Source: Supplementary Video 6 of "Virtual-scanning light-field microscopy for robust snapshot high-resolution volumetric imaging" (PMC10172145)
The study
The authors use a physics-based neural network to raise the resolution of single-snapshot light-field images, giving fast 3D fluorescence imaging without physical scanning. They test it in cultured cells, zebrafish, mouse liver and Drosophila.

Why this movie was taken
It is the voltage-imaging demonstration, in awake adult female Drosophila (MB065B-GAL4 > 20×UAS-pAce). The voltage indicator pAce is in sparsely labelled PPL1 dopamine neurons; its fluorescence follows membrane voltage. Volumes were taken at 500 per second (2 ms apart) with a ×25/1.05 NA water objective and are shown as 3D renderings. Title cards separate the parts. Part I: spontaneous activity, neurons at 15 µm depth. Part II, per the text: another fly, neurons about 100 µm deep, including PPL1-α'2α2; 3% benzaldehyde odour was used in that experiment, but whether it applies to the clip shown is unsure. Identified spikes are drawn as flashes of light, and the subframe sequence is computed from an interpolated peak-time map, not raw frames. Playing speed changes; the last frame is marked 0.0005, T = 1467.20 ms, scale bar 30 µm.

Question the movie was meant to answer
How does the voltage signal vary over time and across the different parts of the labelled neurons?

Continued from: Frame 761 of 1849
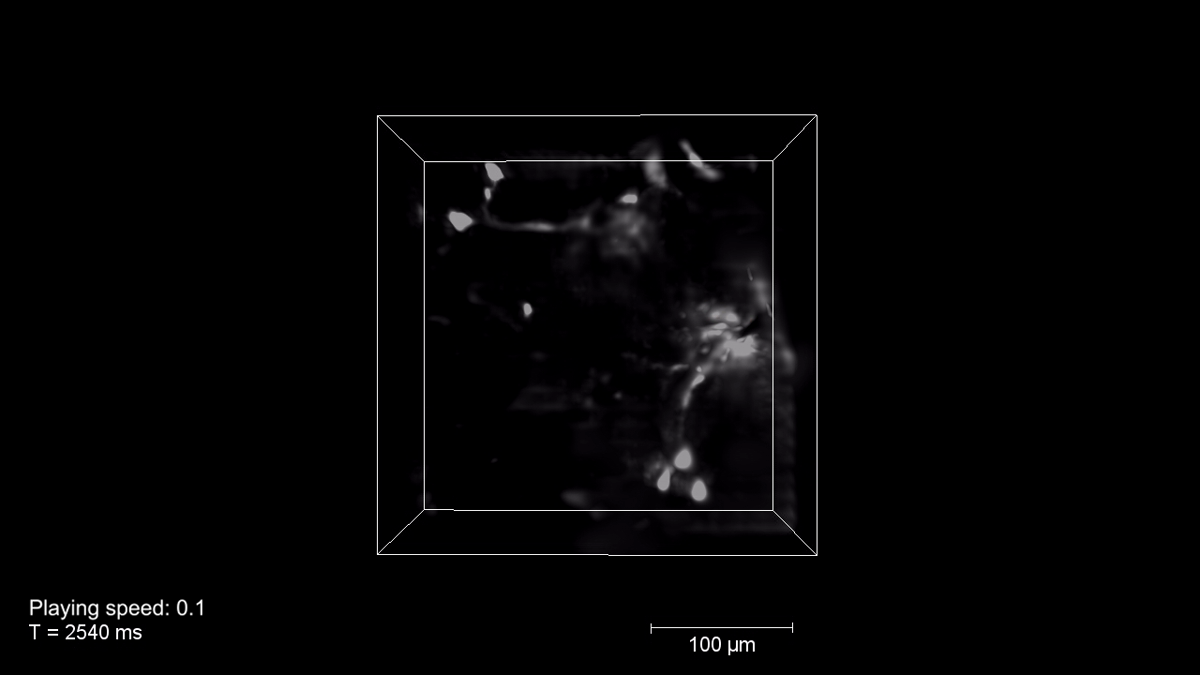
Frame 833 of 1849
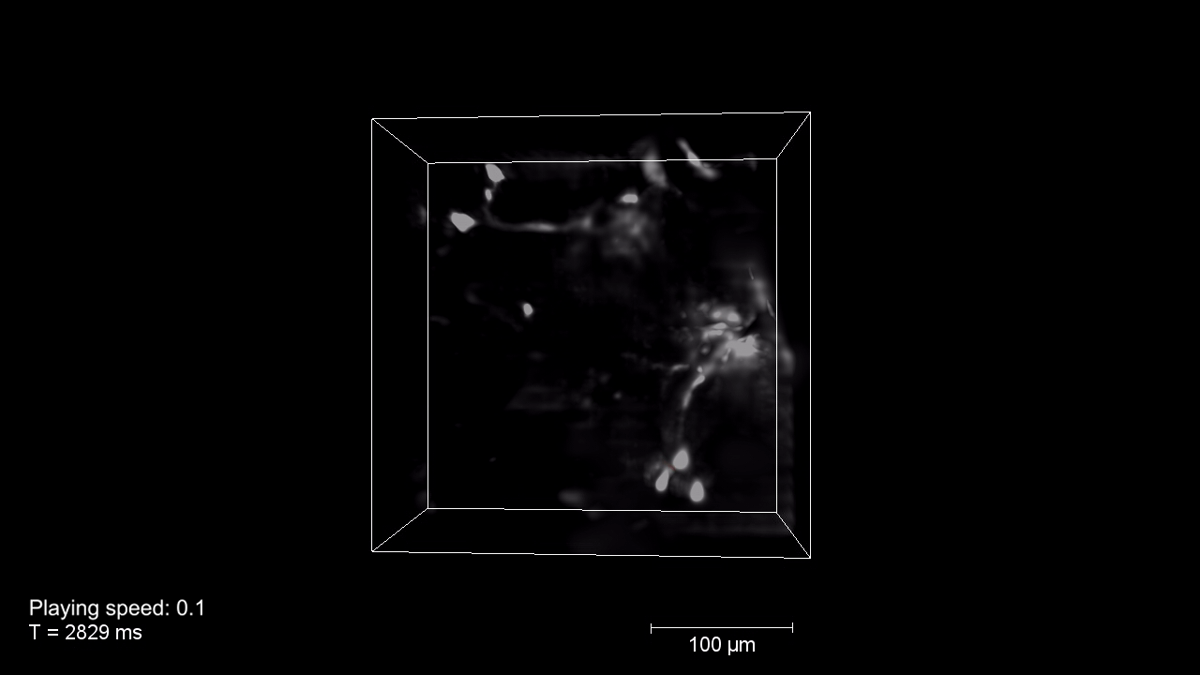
Both groups of dopamine neurons are active, and twice at the same moment. At T = 2636 ms a compact, sensor-rich spot at the two-soma group's arbor edge is marked strongly, while only narrow strips in and beside the three-soma group's dense core are marked. At 2796 ms the far-end soma of the two-soma group is marked together with the patches of the other group's arbor, and its own arbor carries only a trace. The same pairing of far-end soma and opposite patches was seen at 2092 ms. Such repeats make shared input, coupling, or one bilateral neuron seen at both ends more plausible than chance alone, though several events involved one group only.

Neither soma of the two-soma group is marked at 2636 ms. The spike may have reached the cell body too weakly or at another phase, or the spot may belong to a different neuron; its compactness even allows that it is another cell body rather than neuropil.

The three-soma group's arbor also fires alone, in the dense core at 2572 ms and in a small edge patch at 2668 ms. At 2829 ms a trace between two of the three clustered somata is too faint to count as firing.

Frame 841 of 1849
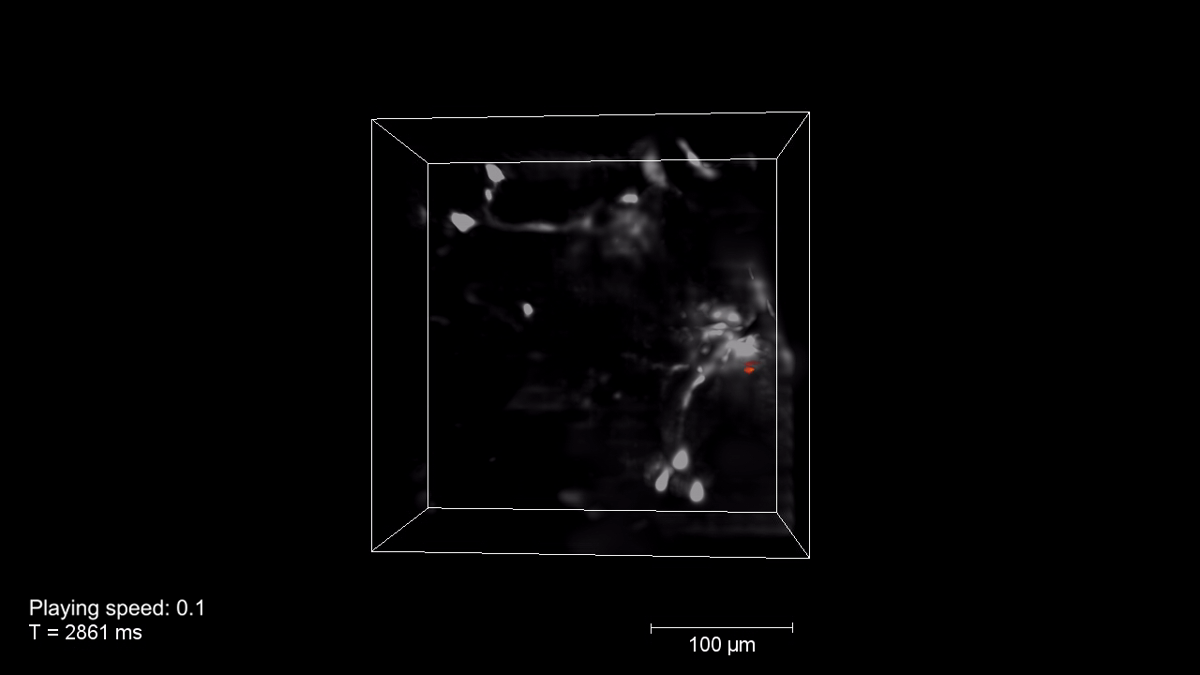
Both groups of dopamine neurons spike together at T = 2845 ms, the strongest overlap so far. In the two-soma group, the side-branch soma and two patches where its neurite meets the arbor are marked, while the far-end soma is not, again pointing to a single cell. One patch covers part of the compact spot marked at 2636 ms and spreads irregularly beyond it, which favours neuropil over a separate cell body.

The three-soma group's arbor is marked across the patches and part of the dense core farthest from its somata, with only a trace where the neurite enters. All four clear events of the two-soma group since 2460 ms coincide with activity here, so the earlier case for independent firing is weaker. Shared input, coupling or bilateral axons now look more likely, though 971 ms shows that one group can be marked alone.

By 2861 ms these marks are gone. A small, weak patch remains on the soma-facing edge of the dense core, a place not marked 16 ms before, so it is probably a separate small event, or noise near the detection threshold.

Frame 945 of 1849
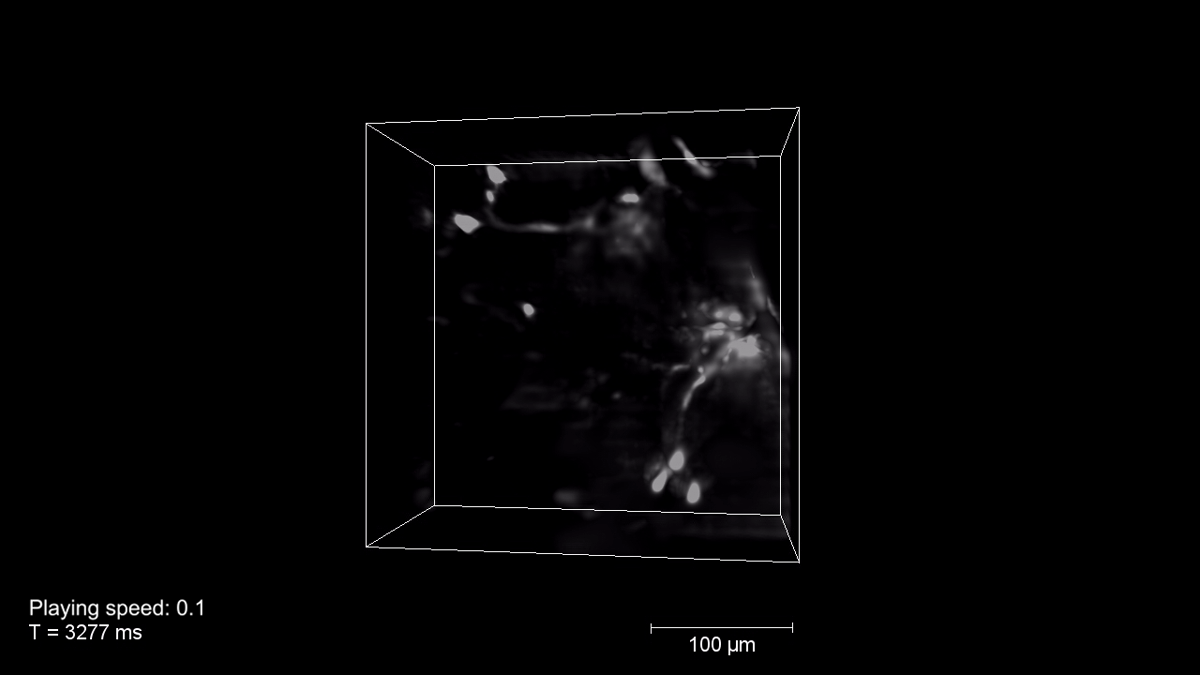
Both groups go on spiking after their shared event rather than falling quiet. The three-soma group's arbor is marked strongly in its patches at T = 2892 ms, in patches and core at 2940 ms, and in the dense core with the neurite's entry at 3052 ms. The regions differ from event to event, so probably not every spike comes from the same neuron.

The two-soma group joins twice. At 2940 ms a small part of its arbor is marked with neither soma; at 2988 ms its side-branch soma is marked strongly with almost nothing in its own arbor. Both moments also show marks in the other group's arbor, which extends the run of coincidences since 2460 ms. A common input, coupling, or axons shared between hemispheres would each predict this, and marks alone cannot separate them.

At 2908 ms, 16 ms after the arbor event at 2892 ms, a small strip is marked between two of the clustered somata, the same place as at 234, 1275 and 1595 ms. It has often come just after an arbor event, yet the delay is far too long for conduction back along the neurite, so a second spike or another cell is more likely.

Activity then thins to small marks in the core at 3149 ms and at its edge at 3229 ms.

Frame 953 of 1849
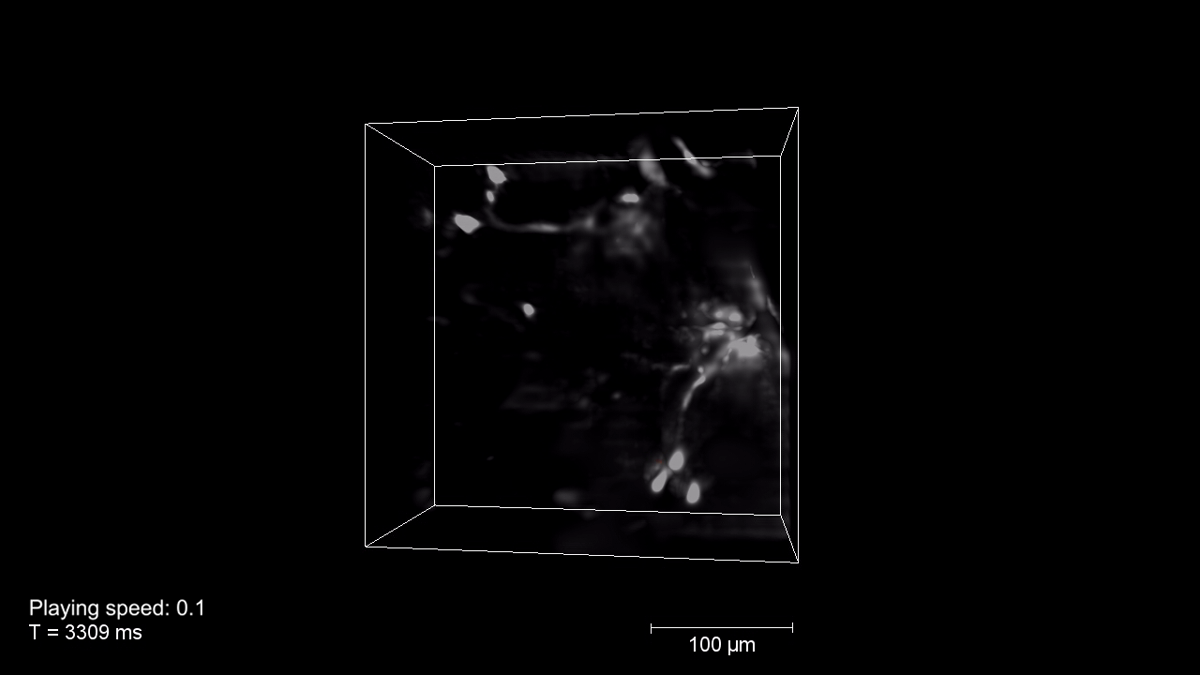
A neuron of the two-soma group spikes at T = 3293 ms, about 300 ms after that group's last clear mark and with almost no activity in the other group. The side-branch soma is marked very strongly, along with an irregular patch in the arbor and a weak spot where the neurite meets it, while the far-end soma is unmarked. This again points to one cell whose spike is detectable at both ends, with the thin neurite between them giving too little signal. The compact, sensor-rich spot stays largely unmarked although neuropil beside it fires, so it may belong partly to another branch or cell.

The three-soma group carries only a faint trace in its arbor, too weak to count as a shared spike. With 170, 474 and 971 ms, this shows that any common input, coupling or bilateral axon does not always mark both arbors. By 3309 ms the soma and arbor marks are gone, as expected after rapid repolarisation, leaving only a negligible trace beside the three clustered somata.

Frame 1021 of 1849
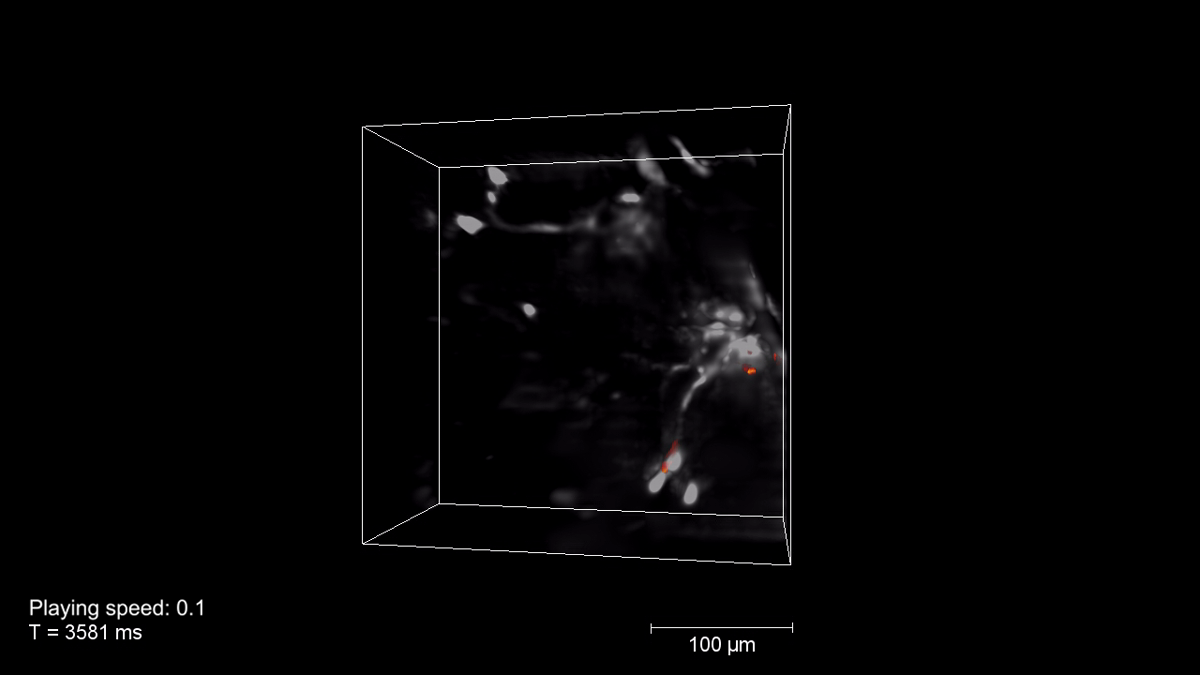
Spike activity now appears close to the three-soma group's cell bodies, after two weaker events in its arbor. At T = 3517 and 3565 ms the patches beyond the dense core are marked, each time with faint specks in the two-soma group's arbor region. At 3581 ms a narrow strip is marked between two of the clustered somata and along the start of a neurite leaving them, together with a small, stronger spot just outside the dense core. Marks at both ends suggest one neuron whose spike invades its proximal neurite, with the stretch between giving too little signal or peaking at another moment. Two cells firing together would look similar.

This place beside the somata has been marked before, at 234, 1595 and 2908 ms among others, but this time the mark also extends along the neurite. That favours a real process of one cell over noise. It again follows an arbor event by 16 ms, yet the arbor site differs, so the earlier spike is unlikely to have simply travelled back.

Most of the soma area and dense core stay unmarked, so the broad arbor spikes seen earlier probably involve other neurons, or other phases. The two-soma group is silent at 3581 ms. No clear mark is seen from 3325 to 3450 ms, and only weak ones at 3469 ms.

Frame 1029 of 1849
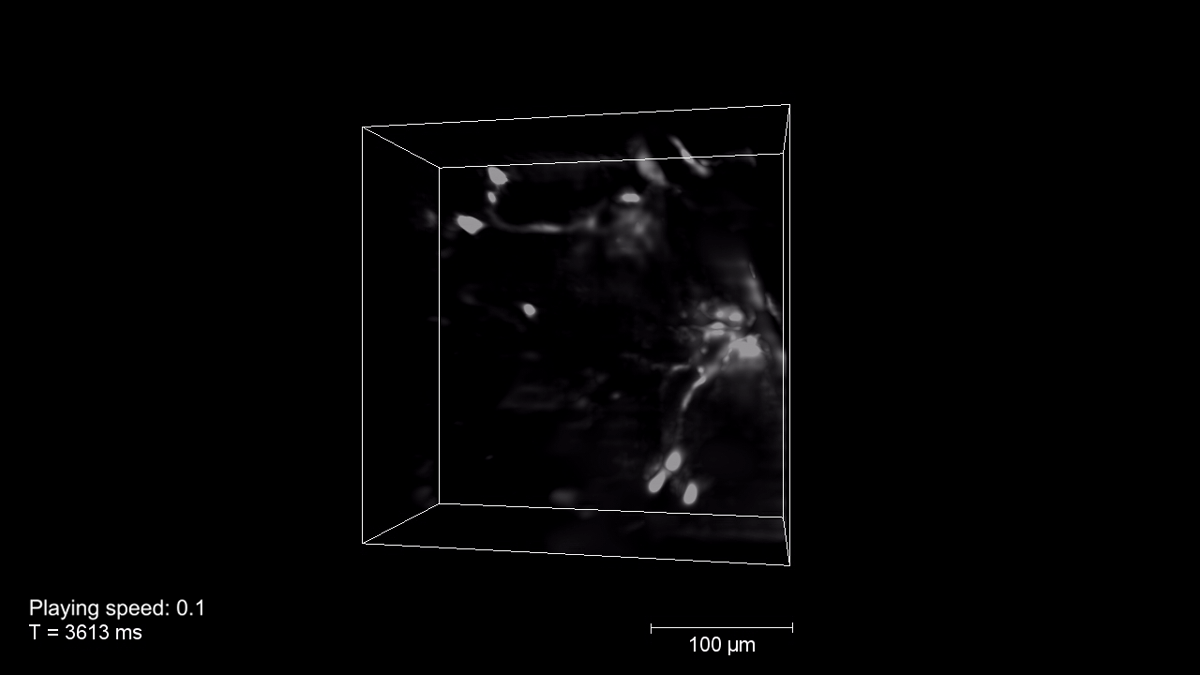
The far-end neuron of the two-soma group fires at T = 3597 ms, its soma marked strongly across much of its area together with a patch at the edge of the arbor. The side-branch soma and the neurite between stay unmarked. This is the other cell from the one that fired at 3293 ms, and the first time its soma is clearly marked together with this arbor; in earlier events, such as 426 and 2092 ms, it was marked without it.

The arbor patch covers the compact, sensor-rich spot that stayed largely unmarked when the side-branch cell fired at 3293 ms. Much of that spot therefore probably belongs to the far-end cell, which would place the two cells' branches in neighbouring parts of one neuropil. A second cell firing in step is not excluded.

The three-soma group has lost its marks by 3597 ms, so the two groups fired within 16 ms of each other but not together. That gap is long for fast electrical coupling or for one spike in a bilateral axon; a slower synaptic link, loosely timed shared input or chance would all fit. By 3613 ms both groups are back at baseline, consistent with rapid repolarisation and with a single spike rather than a sustained burst.

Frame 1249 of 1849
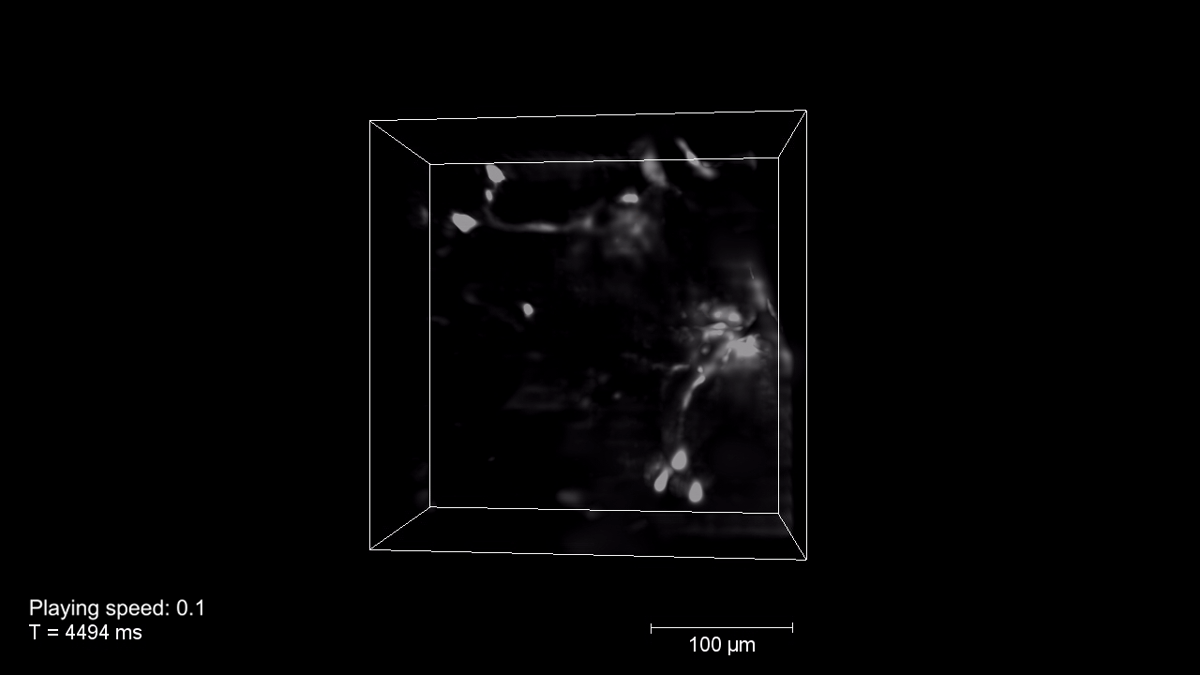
Both groups remain active throughout this stretch. In the two-soma group the side-branch soma is marked strongly at T = 3725, 3805, 4093 and 4478 ms with almost nothing in its own arbor, while at 3917 ms part of the arbor is marked with neither soma. At 4173 ms the far-end soma, a patch of its arbor and part of the three-soma group's arbor are marked together. Soma and arbor marks have thus come apart again, because their peaks fall in different volumes, because one is too weak to detect, or because different cells are involved.

The three-soma group's arbor fires many confined spikes, in its patches (4077, 4269 and 4414 ms), across patches and core (4221 ms) or in the core (4381, 4430 and 4478 ms). Each occupies a different part of the neuropil, so several neurons or branches probably contribute, and dopamine release, if these are terminals, would shift between local targets. None equals the extent of the broad spikes of the first two seconds. Fewer cells firing together or a falling signal-to-noise ratio could both explain that.

At 4301 ms one of the clustered somata and a dim body beside it are marked strongly while the arbor is silent, the clearest somatic mark in this group. A soma here can therefore show a detectable spike, and its silence during arbor spikes is not simply lack of sensor.

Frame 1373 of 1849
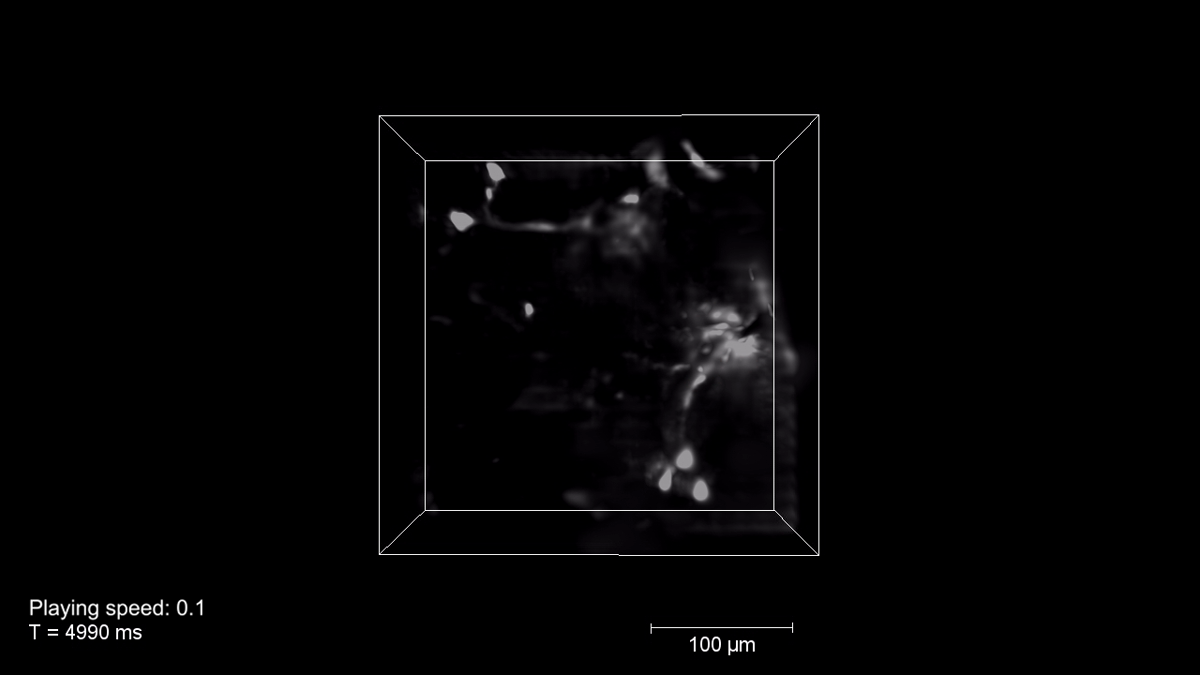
Both groups keep firing sparsely, in small events, to the end of this recording. The three-soma group's arbor is marked in patches and core at T = 4510 ms, and at 4654 ms only at the part of the dense core farthest from its somata, with the neurite and all three somata unmarked. The recurrence of such confined marks makes neurons with branches limited to part of this neuropil more plausible, although an early or late phase of a wider spike would look the same. If those branches release dopamine, one such spike would act on only a small part of the arbor's targets.

In the two-soma group the side-branch soma is marked at 4702 ms with only a trace in its arbor and nothing clear in the other group, another spike seen mainly at the soma. A tiny arbor spot at 4622 ms is close to the detection limit. At 4878 ms both arbors carry small marks at once, the last coincidence here, and weak marks in the three-soma group's arbor follow at 4926 and 4974 ms.

Nothing is marked from about 4720 to 4860 ms, or at 4990 ms. With moments about 16 ms apart, this is a likely pause, but a spike of a few milliseconds could still have been missed.

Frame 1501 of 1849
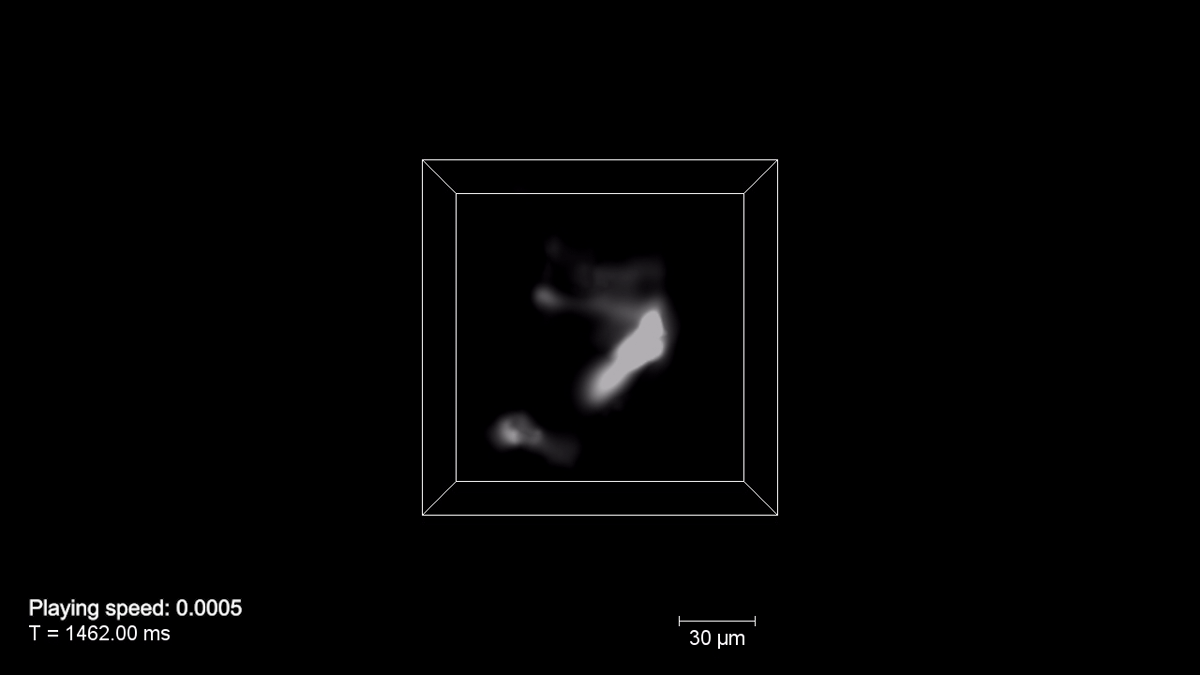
The system is now a different fly, where the PPL1-α'2α2 dopamine neuron lies about 100 µm deep, and no part carries a spike mark at T = 1462.00 ms. In other work this cell type sends its axon to the α'2 and α2 compartments of the mushroom body's vertical lobe. The strongest pAce signal fills a thick, elongated region about 50 µm long, probably dense arbor. A thin process runs from one end of it to a small swelling, and a separate, weaker structure lies beyond the other end. Neither can be identified as soma, axon or dendrite from this view, and brightness again partly reflects sensor amount.

The question shifts from when neurons fire to how one spike travels. At a typical unmyelinated speed of roughly 0.1–0.5 m/s, a spike would cross 50 µm in 0.1–0.5 ms, less than one 2 ms sample. Its order across branches must therefore come from the interpolated peak times. Whether odour drives this spike is uncertain.

